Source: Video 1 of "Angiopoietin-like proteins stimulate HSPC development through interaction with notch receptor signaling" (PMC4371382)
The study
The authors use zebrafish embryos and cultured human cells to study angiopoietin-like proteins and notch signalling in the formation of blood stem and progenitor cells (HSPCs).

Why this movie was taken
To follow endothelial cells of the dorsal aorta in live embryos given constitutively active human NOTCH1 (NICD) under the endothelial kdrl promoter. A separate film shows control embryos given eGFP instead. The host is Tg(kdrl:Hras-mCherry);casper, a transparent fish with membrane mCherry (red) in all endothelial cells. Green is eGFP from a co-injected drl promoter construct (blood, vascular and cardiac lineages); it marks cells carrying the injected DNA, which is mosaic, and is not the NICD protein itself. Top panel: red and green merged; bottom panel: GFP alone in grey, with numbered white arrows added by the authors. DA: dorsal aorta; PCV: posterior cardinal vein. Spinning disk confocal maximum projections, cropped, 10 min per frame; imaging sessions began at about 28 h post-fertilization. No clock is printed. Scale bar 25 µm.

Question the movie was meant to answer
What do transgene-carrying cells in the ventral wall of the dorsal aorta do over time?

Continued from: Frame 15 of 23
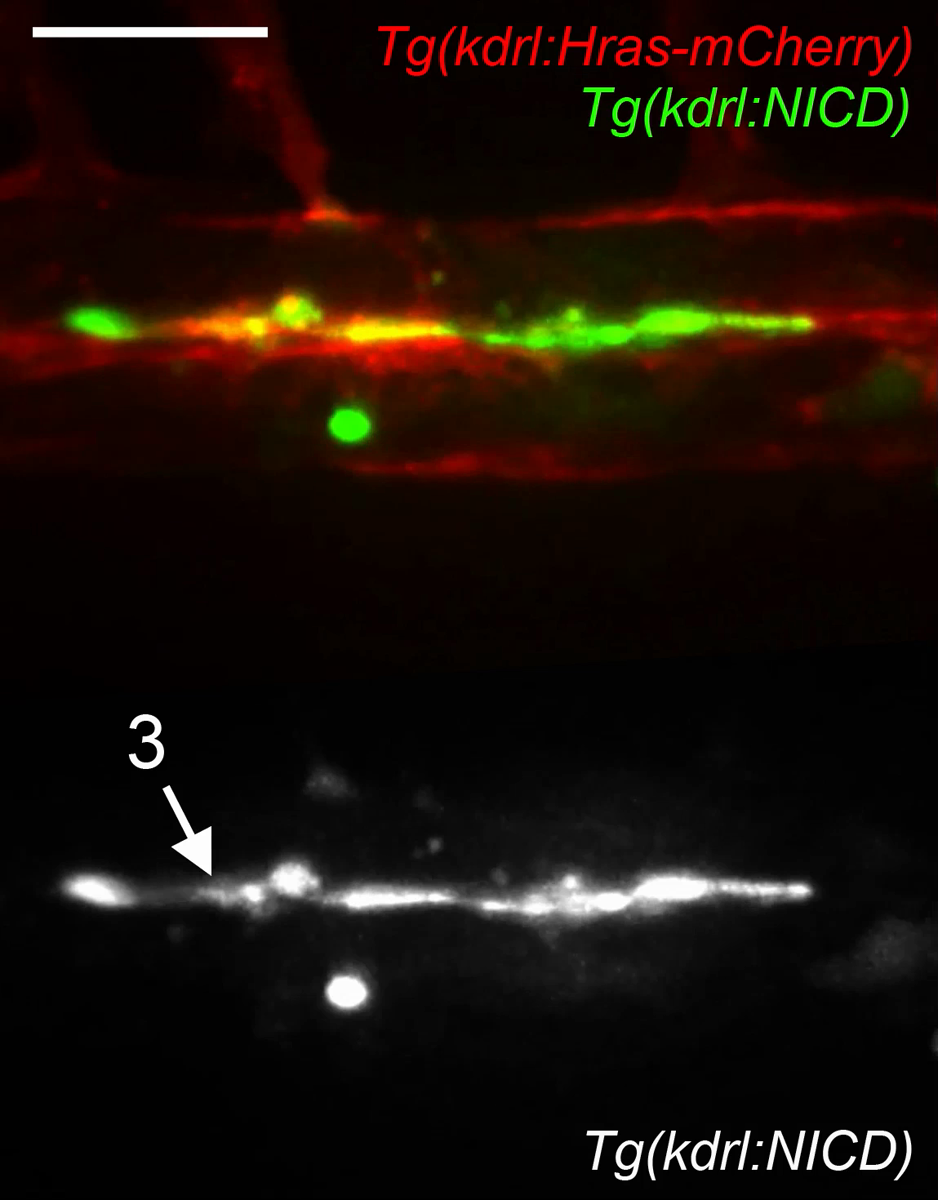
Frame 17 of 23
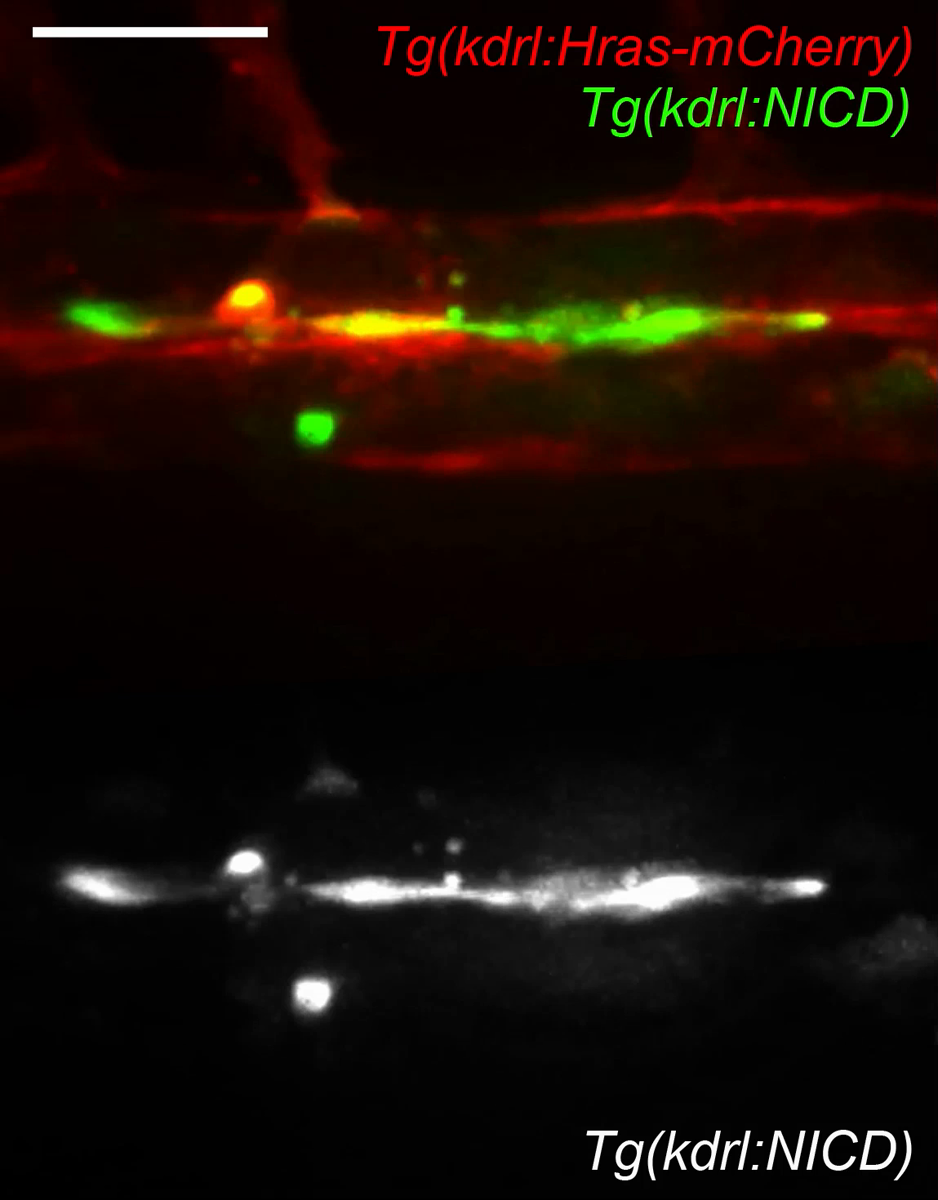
Cell 3 now appears to take the same route as cells 1 and 2, drawing its contents into a compact body on the luminal side of the aortic floor. Within 10 min its granular stretch is replaced by a dense, mCherry-rich mass with a GFP-bright core at the arrow. The mass then lifts about 2 µm further into the lumen and rounds to about 6 µm, its mCherry envelope wider than the GFP core. The earlier lumpy body vanishes as this one forms. That body was relatively GFP-rich and poor in mCherry, so it was probably cell 2 being released, but it could have moved 6 µm and merged with this mass.

Dim grains stay below the rounded body, and a small fragment on the vein side appears briefly, so some material is left behind while most of the cell seems to lift as one piece. This looks like budding into the lumen, though extrusion of a dying cell can look similar and neither fate is marked. The mCherry-labelled floor stays continuous beneath it, suggesting that neighbouring endothelium keeps the wall sealed.

The surviving GFP-positive cells stay elongated, and the oval one lengthens along the floor, so leaving the wall remains selective. The strand beneath cell 1's old site persists and thickens, favouring a separate living cell over residue.

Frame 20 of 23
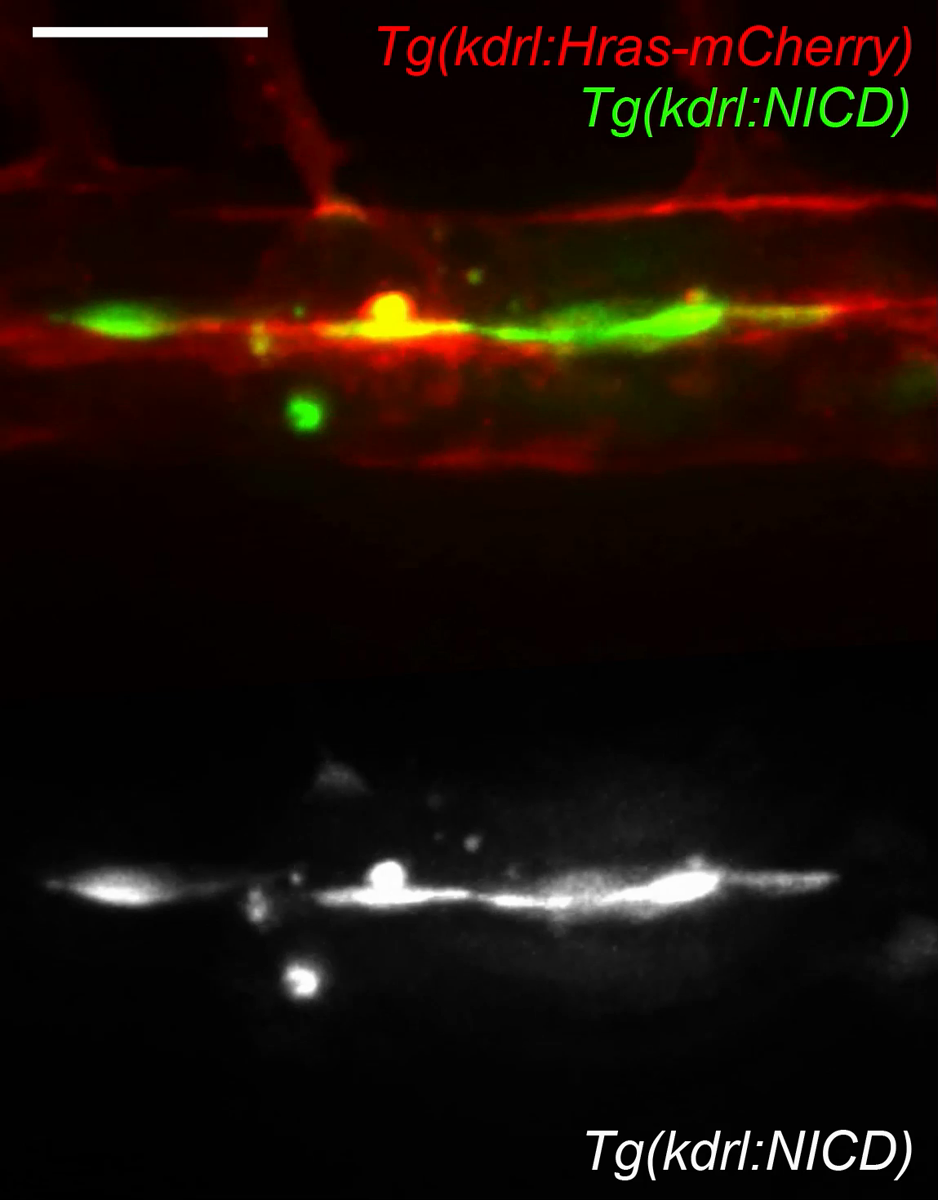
Cell 3's rounded body has left its original place in the aortic floor and moves along the luminal surface, as cell 1's did, but more steadily. It advances about 5 µm every 10 min, 15 µm in all, and now sits as a roughly 6 µm dome against the persistent strand-like cell. Even, slow travel fits an adhesive body rolling or dragged by flow, or a living cell crawling; free flow would have swept it away.

The body keeps its GFP core and mCherry envelope at nearly constant brightness and sheds no obvious new pieces, so its membrane is probably intact over these 30 min. Grains remain at its old site, and it has not moved toward the vein, so it does not follow the usual HSPC route; whether it is a viable budded cell or an extruded one is untested.

The strand stays elongated beneath it, and the oval cell tapers into a two-ended spindle, both still spread within the wall. GFP-positive cells therefore continue to differ in fate.

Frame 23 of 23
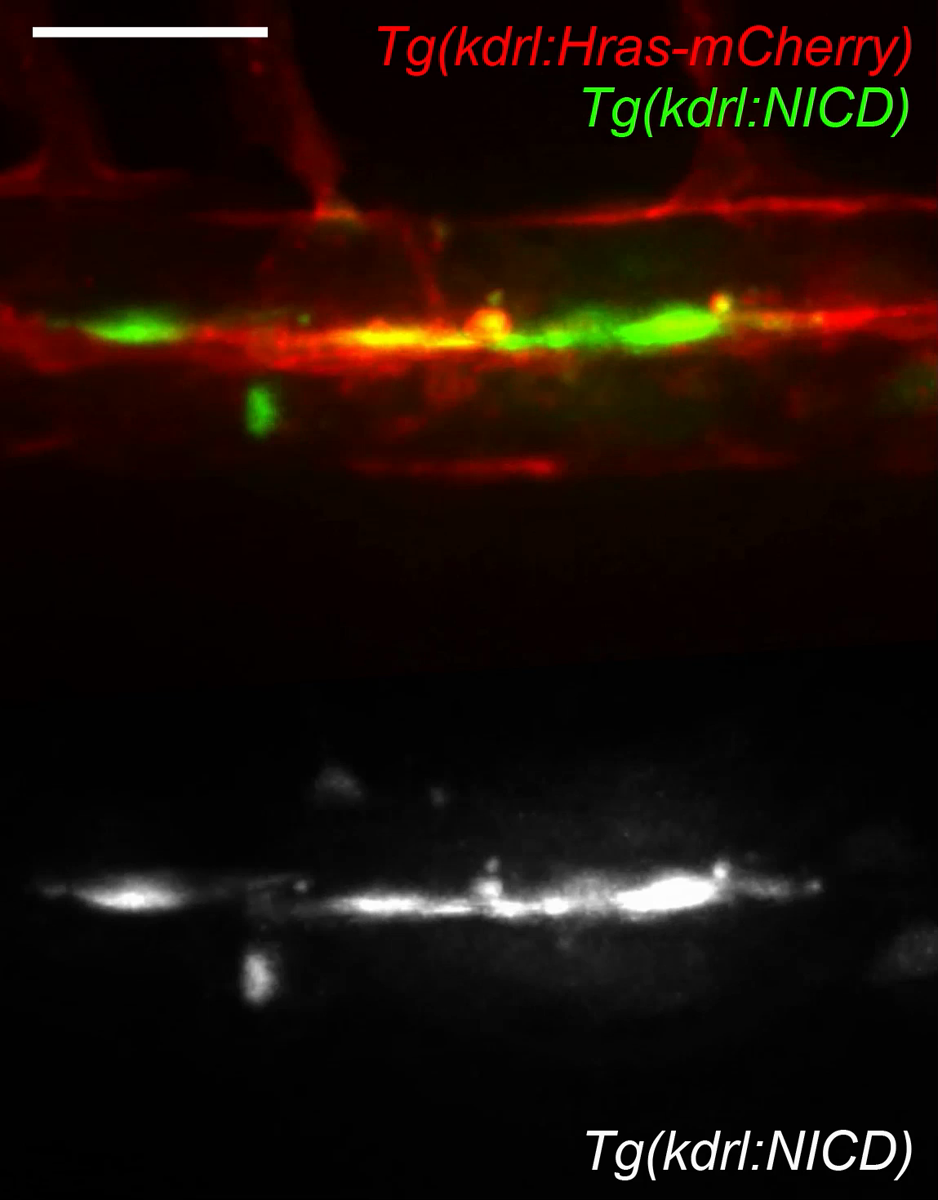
Cell 3's body stays whole on the aortic floor and then changes abruptly. It creeps 2-3 µm per 10 min as an intact dome, then shifts about 6 µm in the last 10 min and loses most of its GFP and roughly half of its mCherry, leaving a rounded, mCherry-rich body about 5 µm wide close to the floor. The main body may have been washed into the circulation, leaving residue; membrane rupture leaking cytoplasm would also explain the GFP loss. Release would be compatible with a living cell, rupture would mean death, and one frame cannot separate them. The bead beside it was probably already nearby, so it need not be a new fragment.

Grains at the old site fade, perhaps cleared. The compact cell over the vein dims, elongates and moves about 5 µm, fitting a motile macrophage or blood cell, but no engulfment is visible.

The oval and strand-like cells stay spread; the unnumbered neighbour also stays, though its far process becomes thin and beaded. All three numbered cells thus left their places in the floor, on the luminal side rather than visibly toward the vein. In the eGFP control film both numbered cells stay spread in the floor through all 32 frames, which supports a link to NICD, although each film follows only a few cells.

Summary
The aortic floor contains flat endothelial cells, some of which normally contract, bend toward the vein and leave as HSPCs. NICD should keep Notch target genes on in cells carrying it, although GFP reports only DNA uptake. For about 60 min the numbered cells stay spread in the floor, and a small bulge on cell 2 swells and shrinks. Between 60 and 100 min cell 1 contracts on the luminal side with fragments nearby. Its rounded body then travels along the lumen and is gone by 130 min, probably released into the flow. Cell 2 condenses to a ball by about 90 min, protrudes into the lumen at 140 min and is no longer distinguishable by 150 min, having probably been released or merged with cell 3's mass. Cell 3 rounds into the lumen by 160 min, moves along the wall as an intact dome to 210 min, then loses most of its GFP by 220 min, leaving an mCherry-rich body. Other GFP-positive cells remain elongated, and the floor shows no obvious gap. NICD-injected cells thus leave the wall by rounding into the lumen; whether they live afterwards is not shown.

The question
All three numbered cells contract, round up on the luminal side and leave their places in the floor. Frames 7-14 show this for cell 1 and frames 15-23 for cell 3; cell 2's end, in frames 10-16, is less certain. In the eGFP control film the two numbered cells stay flat in the floor through all 32 frames, and its caption describes the behaviour under study as budding from the aorta. Together they suggest that NICD promotes budding. The movie answers partly: departure is clear, but not its outcome. Compact, smooth bodies fit budded cells; fragments, exit into the lumen rather than toward the vein and cell 3's final loss of GFP leave extrusion or death possible. No blood or death marker is present, few cells are followed, and projections hide depth. Other GFP-positive cells stay spread through frame 23, so the outcome is not universal.

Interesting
1. Three touching cells leave in succession, lifting off within about 70 min of each other, while other GFP-positive cells stay. Similar transgene dose, shared lineage or a signal from a departing neighbour could explain this. The sequence is fairly clear, but its cause is unknown. Other work gives room for both help and harm: NICD restores missing blood progenitors when Notch input is low [PMC8833884], whereas HSPC generation needs Notch to be repressed by Dnmt1 [PMC9188753]. Tagged NICD with runx1 and caspase reporters would separate budding from death; ablating one cell would test spread.

2. Two long-lived survivors, the oval cell and the unnumbered neighbour, show little mCherry relative to GFP. They may have weak kdrl activity, hence little NICD, or not be endothelial, since drl also marks blood. This is tentative: the mCherry-positive strand survives too, and cell 1 initially looked mCherry-poor. Single optical sections and NICD staining would help.

3. Rounded bodies of cells 1 and 3 travel slowly along the lumen, while the compact cell over the vein goes the opposite way, about 40 µm overall. Opposing flow acting on adhesive cells is plausible; crawling is possible. Round GFP-positive bodies over the vein also occur in the control film, so they are not by themselves a sign of NICD damage. Stopping the heart briefly and labelling macrophages would separate flow from crawling.

